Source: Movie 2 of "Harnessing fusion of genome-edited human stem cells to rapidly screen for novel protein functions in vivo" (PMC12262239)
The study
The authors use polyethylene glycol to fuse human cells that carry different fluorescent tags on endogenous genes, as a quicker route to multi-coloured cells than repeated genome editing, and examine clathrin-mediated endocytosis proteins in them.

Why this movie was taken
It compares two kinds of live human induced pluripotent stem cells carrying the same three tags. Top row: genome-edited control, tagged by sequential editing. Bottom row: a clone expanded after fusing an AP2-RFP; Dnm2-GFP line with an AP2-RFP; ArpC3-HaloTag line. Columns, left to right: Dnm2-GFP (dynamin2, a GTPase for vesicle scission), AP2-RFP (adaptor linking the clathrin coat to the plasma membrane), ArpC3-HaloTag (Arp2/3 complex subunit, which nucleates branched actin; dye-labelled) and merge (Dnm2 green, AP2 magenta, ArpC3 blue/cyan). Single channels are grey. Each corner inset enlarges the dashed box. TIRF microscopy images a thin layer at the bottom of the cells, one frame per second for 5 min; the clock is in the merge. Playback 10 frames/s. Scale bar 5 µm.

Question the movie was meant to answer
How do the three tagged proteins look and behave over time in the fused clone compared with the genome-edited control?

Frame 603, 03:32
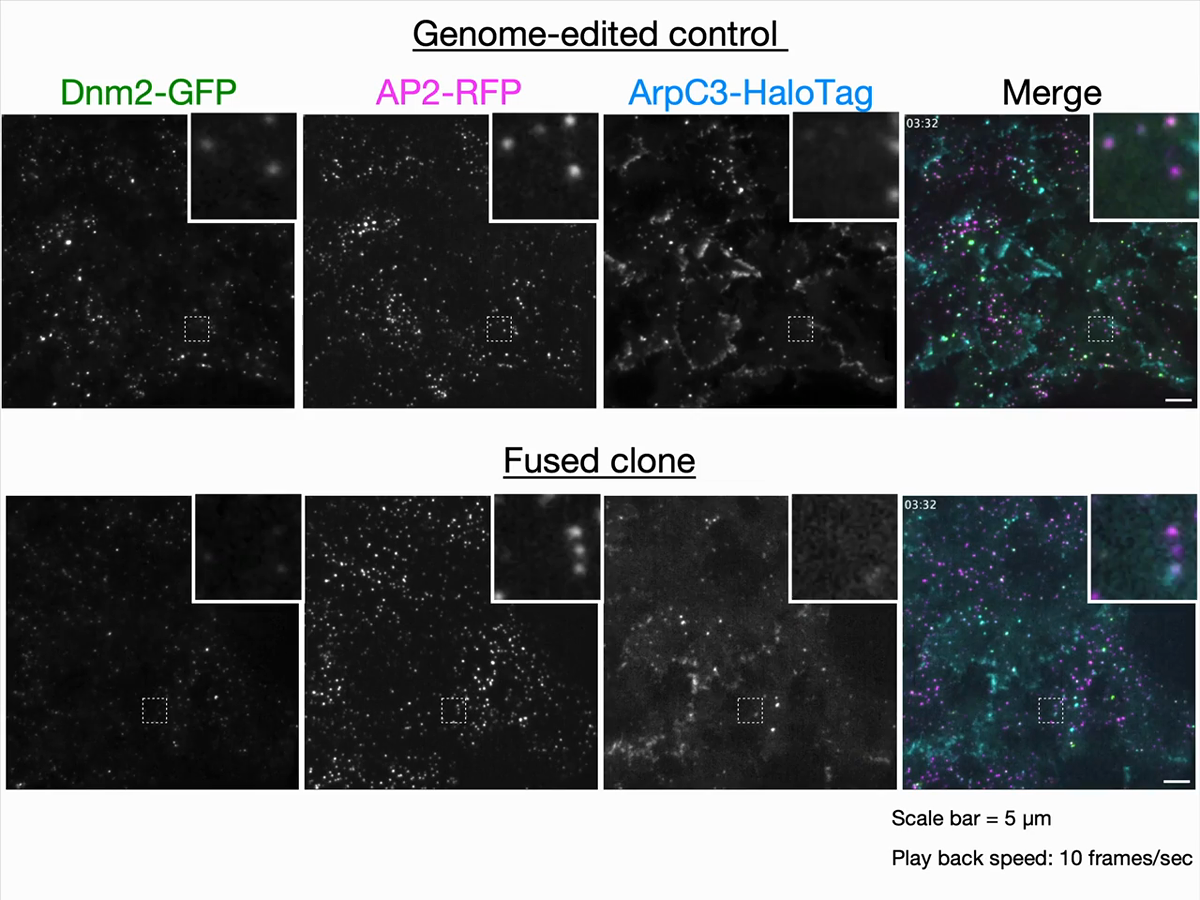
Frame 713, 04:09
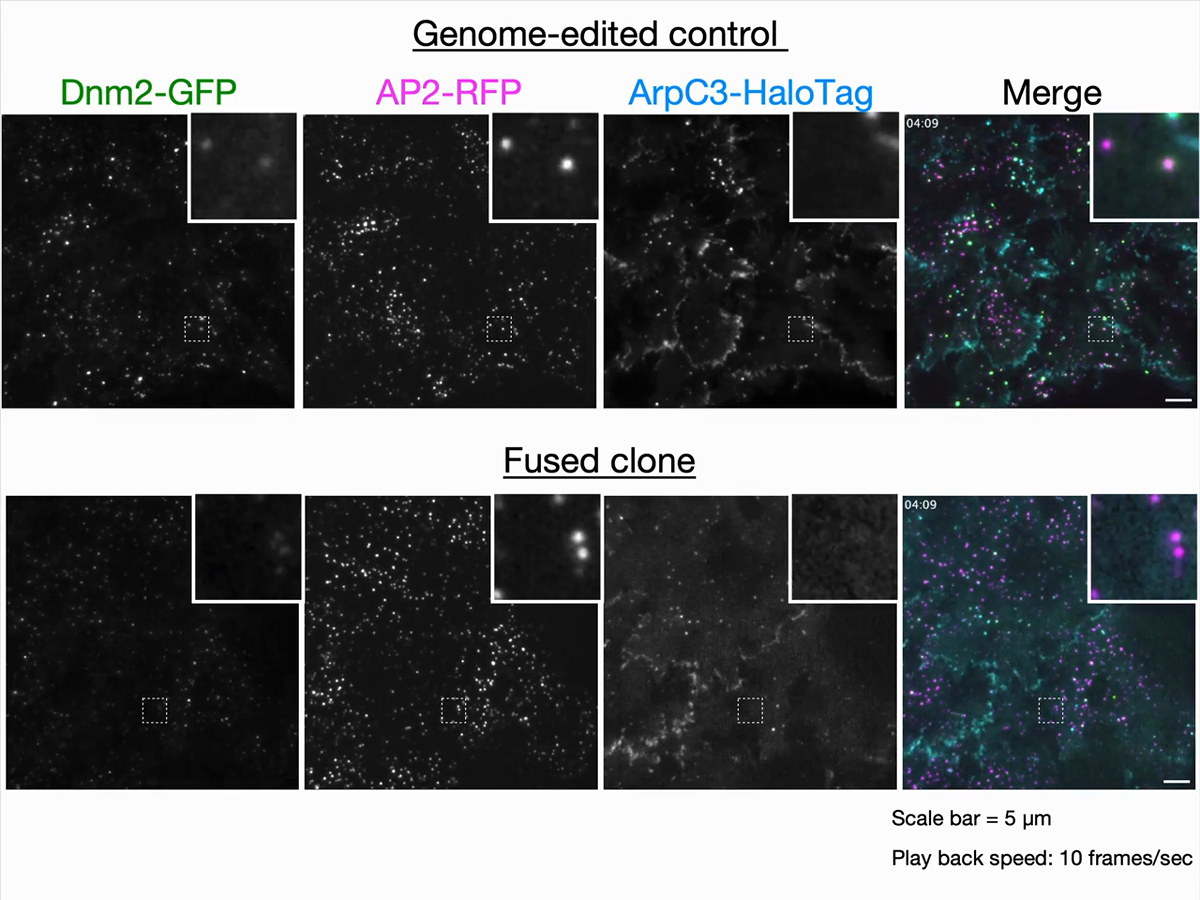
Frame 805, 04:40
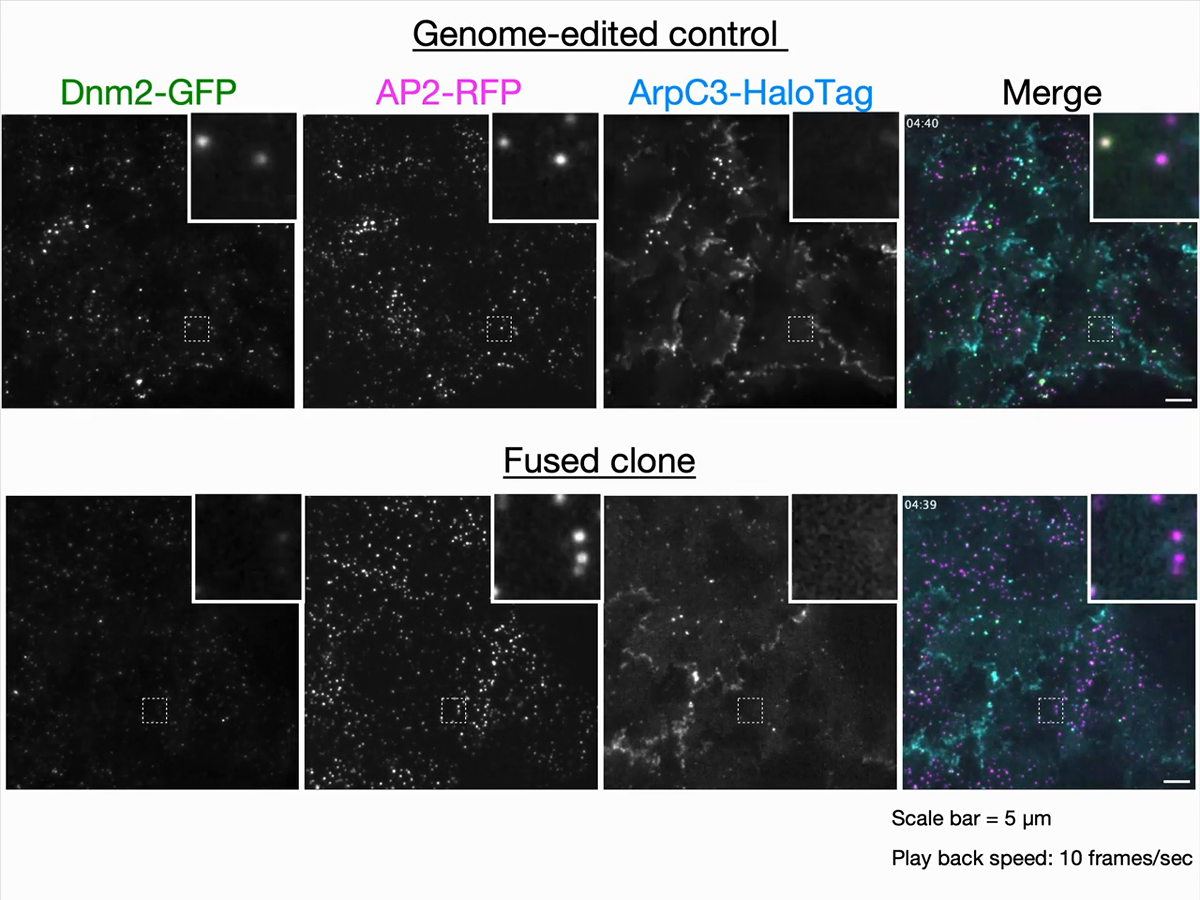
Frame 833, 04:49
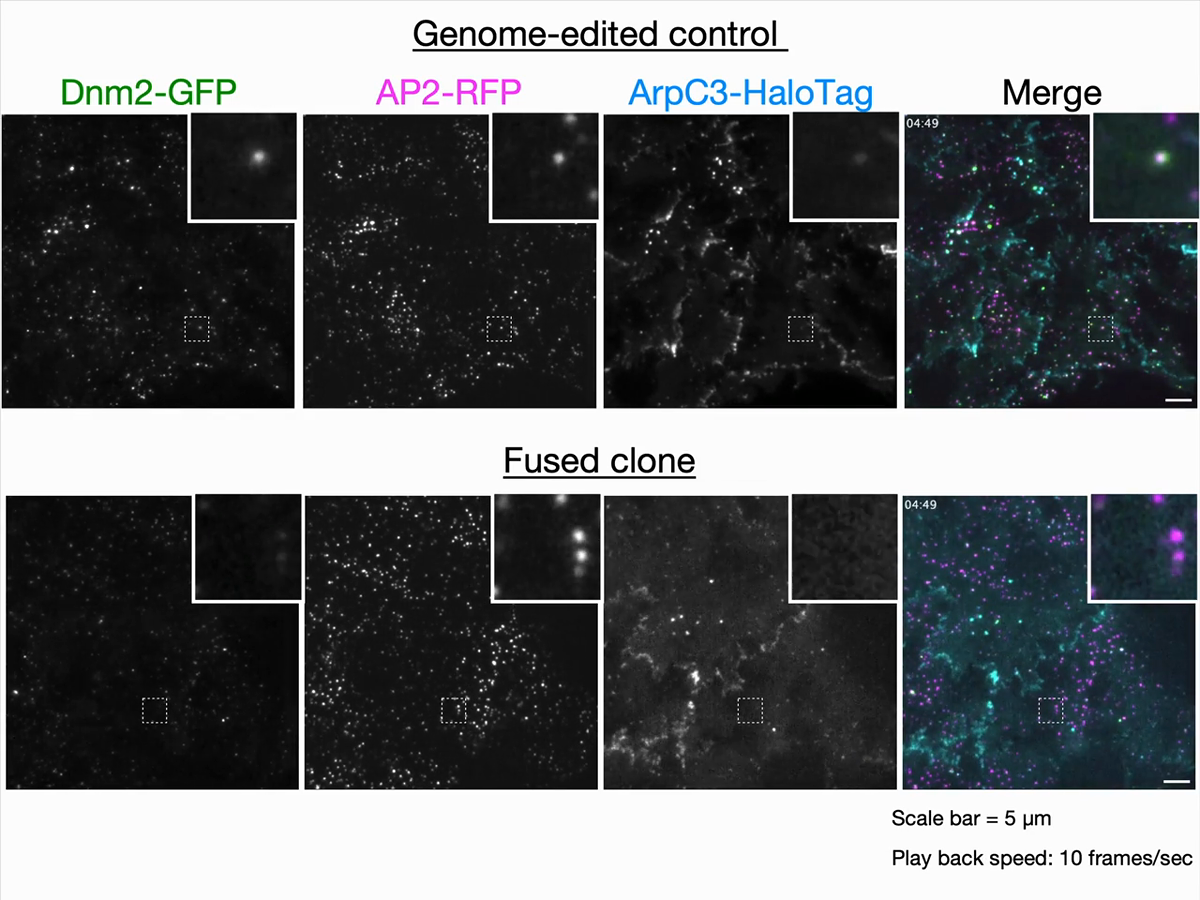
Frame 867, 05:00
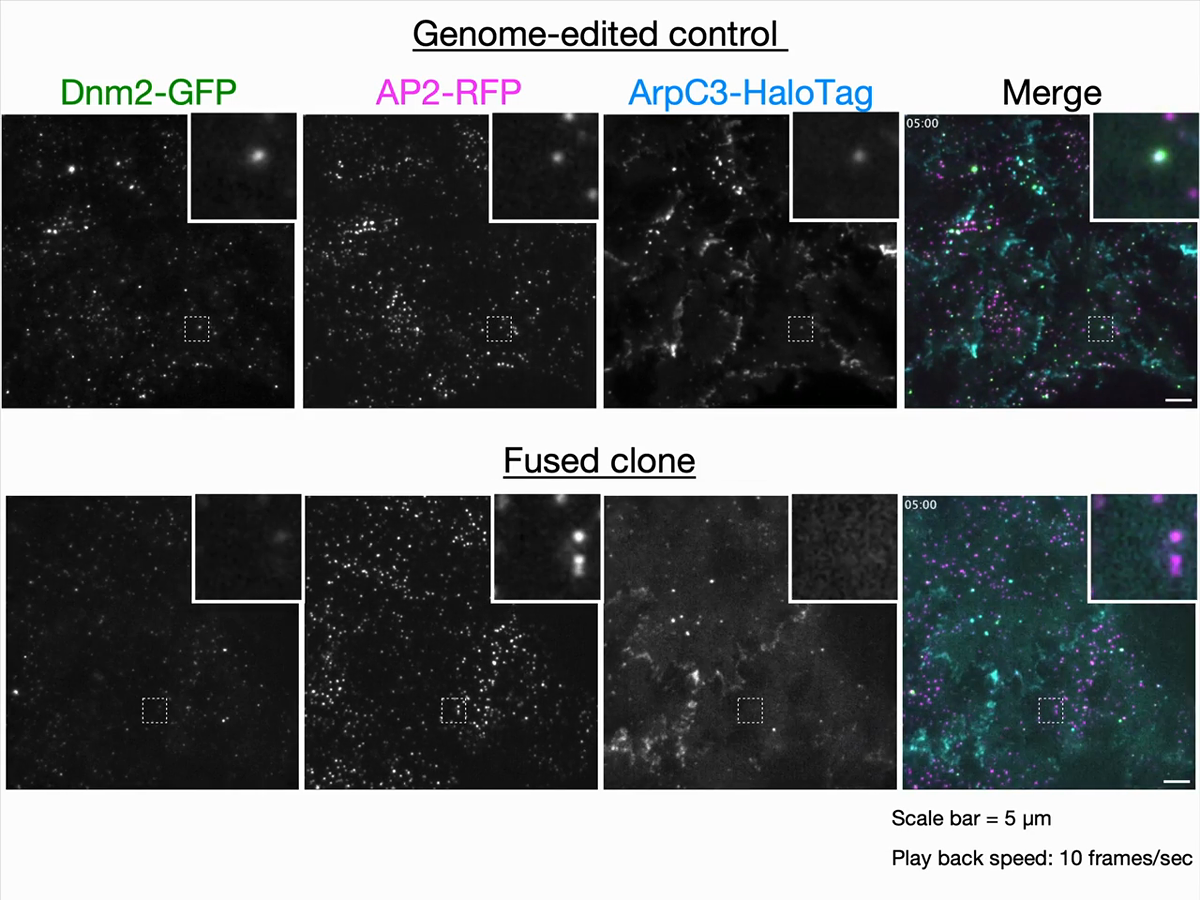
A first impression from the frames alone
Neighbouring coats move relative to one another beside an ArpC3 band. Between about 03:12 and 04:44 the lower-right coat shifts toward the left coat, which hardly moves, and the upper-right coat slides to the inset edge. By eye the relative shift is of the order of a micrometre. Stage drift would move all coats equally, so local membrane or cortex flow is plausible. An ArpC3 band lies on the side from which the coats move. That the band drives the flow is inference; replacement of one coat by another nearby could mimic movement.

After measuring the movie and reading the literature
Neighbouring endocytic coats drift together in patches
In the two stem-cell fields of one movie, the protein coats that form endocytic vesicles do not sit still: coats within about 4–6 µm of each other drift together at roughly 0.2–0.4 µm per minute, for reasons the movie cannot settle.

Cause cannot be tested here: there is no membrane, F-actin or myosin label and no inhibitor. What follows separates what is seen from what is inferred.

Seen: the inset motion is real. The lower-right AP2 coat glides about 1.17 µm in 92 s without a jump or loss of signal, while the left coat moves about 0.16 µm; their spacing shrinks from 3.64 to 2.68 µm. Three of four inset coats move up-left. One correction: the 'upper-right coat' is two, a new one taking over 0.4 µm away near 248 s.

Seen: the inset is not special. In 2 of 2 hiPSC panels, one field each, coats within 4–6 µm share direction. Neighbours predict a coat's velocity with r about 0.7 in the control and 0.5 in the fused clone. Subtracting neighbour motion removes 49% and 42% of 40-s mean-square displacement, in 7 of 7 time windows each; subtracting a distant patch adds displacement instead. Drift of the stage therefore cannot explain it. The other half is not shared.

It does not repeat in the one other testable movie. Neither SK-MEL-2 panel in media-2 shows clear coherence, and local subtraction does no better than distant subtraction, although an injected flow was recovered. Cell type, marker and motility all differ, so I claim nothing beyond the two hiPSC fields.

Inferred: coats are carried by local movement of membrane, cortex or thin cell margins. Coats tend to move away from ArpC3 bands (0.11–0.25 µm/min at 1–2 µm in the control, weaker in the fused clone), as retrograde flow predicts. Against a simple cortical-flow reading, ArpC3 features without AP2 follow nearby coats only weakly, and barely in the fused clone. Against the particular band as driver, coats moved before it brightened and far-side coats move toward it. Against self-propulsion, the moving coat has almost no ArpC3 until late, and ArpC3-low coats share as much motion as ArpC3-high ones in the control. The still coat may lie in an adjoining cell; that stays open.

The source paper does not report this in the text read, Figures 1 and 2, or Figs S1 and S2. The nearest paper is Jin et al. 2022, PMC9217951: directional motion of ArpC3-positive coats, read as pushing by local actin. Advection by cortical flow is known elsewhere (PMC10238861). What is left as new is a number: nearly half of coat displacement in these two fields is collective. Jin's ArpC3 difference was not re-tested and need not be affected.

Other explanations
1. Cell or cell-margin translation, with the nearly still left coat in an adjoining or overlapping cell: not excluded, about 0.35 for the inset (overlaps with the best explanation). For: 0.65 against about 0.1 µm/min only 1.7 µm apart. Against: no boundary visible by eye in diffuse ArpC3. Needs a membrane label; cannot be run.
2. Per-coat pushing by its own Arp2/3 actin: about 0.1 as main cause of the shared part; may contribute to the unshared half, which was not tested. Against: ArpC3-low coats share as much motion (control) and the moving inset coat has little ArpC3.
3. Replacement of coats: excluded for the lower-right coat; TRUE for the upper-right at about 248 s.
4. Stage drift: excluded (field drift about 0.1 µm/min; opposite flows in one frame; distant-patch subtraction makes displacement larger).
5. Tracking, linking or compression artefact: under 0.05. The Dnm2 panel appears frozen at about 245–265 s near the box; AP2 is unaffected. Subtraction alone lowers straightness through noise in SK-MEL-2 (0.49 to 0.37 local, 0.40 distant), so straightness is the weaker measure there; in hiPSC control the distant null does not lower it.

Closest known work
NEAREST: PMC9217951 (Jin et al. 2022; keyword passages opened), cited as source of this control line. Same: directional lateral motion of AP2 coats, same tags, TIRF. It finds ArpC3-positive sites move slower but more directionally before scission and reads this as asymmetric actin pushing the coat. Different: per-site; no neighbour correction or collective motion in passages found.
PMC12956820 (PNAS 2026; passages opened): AP2 displacement in hiPSCs by Myo1E status and tension. Same: coat motility. Different: per-site.
PMC10238861 (passages opened): PAR proteins in the worm zygote advected by actomyosin flow. Same principle; other cell and cargo.
Openings only: PMC2535565 (retrograde actin flow), PMC12849310 (Dictyostelium cortex flows while membrane components do not), PMC3978067, PMC2777510.
LEFT AS NEW: only the measured share of coat motion held in common with neighbours, in two hiPSC fields. Ten title-and-abstract searches found no such map; weak evidence of absence.

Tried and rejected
Stage drift (rejected). Replacement (rejected lower-right, accepted upper-right). Nearby ArpC3 band as trigger (motion precedes brightening). Own-actin propulsion of the inset coat. SK-MEL-2 as repeat (absent). AP2-free ArpC3 features as flow tracer (weak; fused near null). ArpC3-high against -low coats (no clear difference in shared motion in control). media-7 unsuitable. Script reading of the SK-MEL-2 scale bar failed; 0.2 µm/px from the displayed bar, affecting only absolute speeds and distances there.

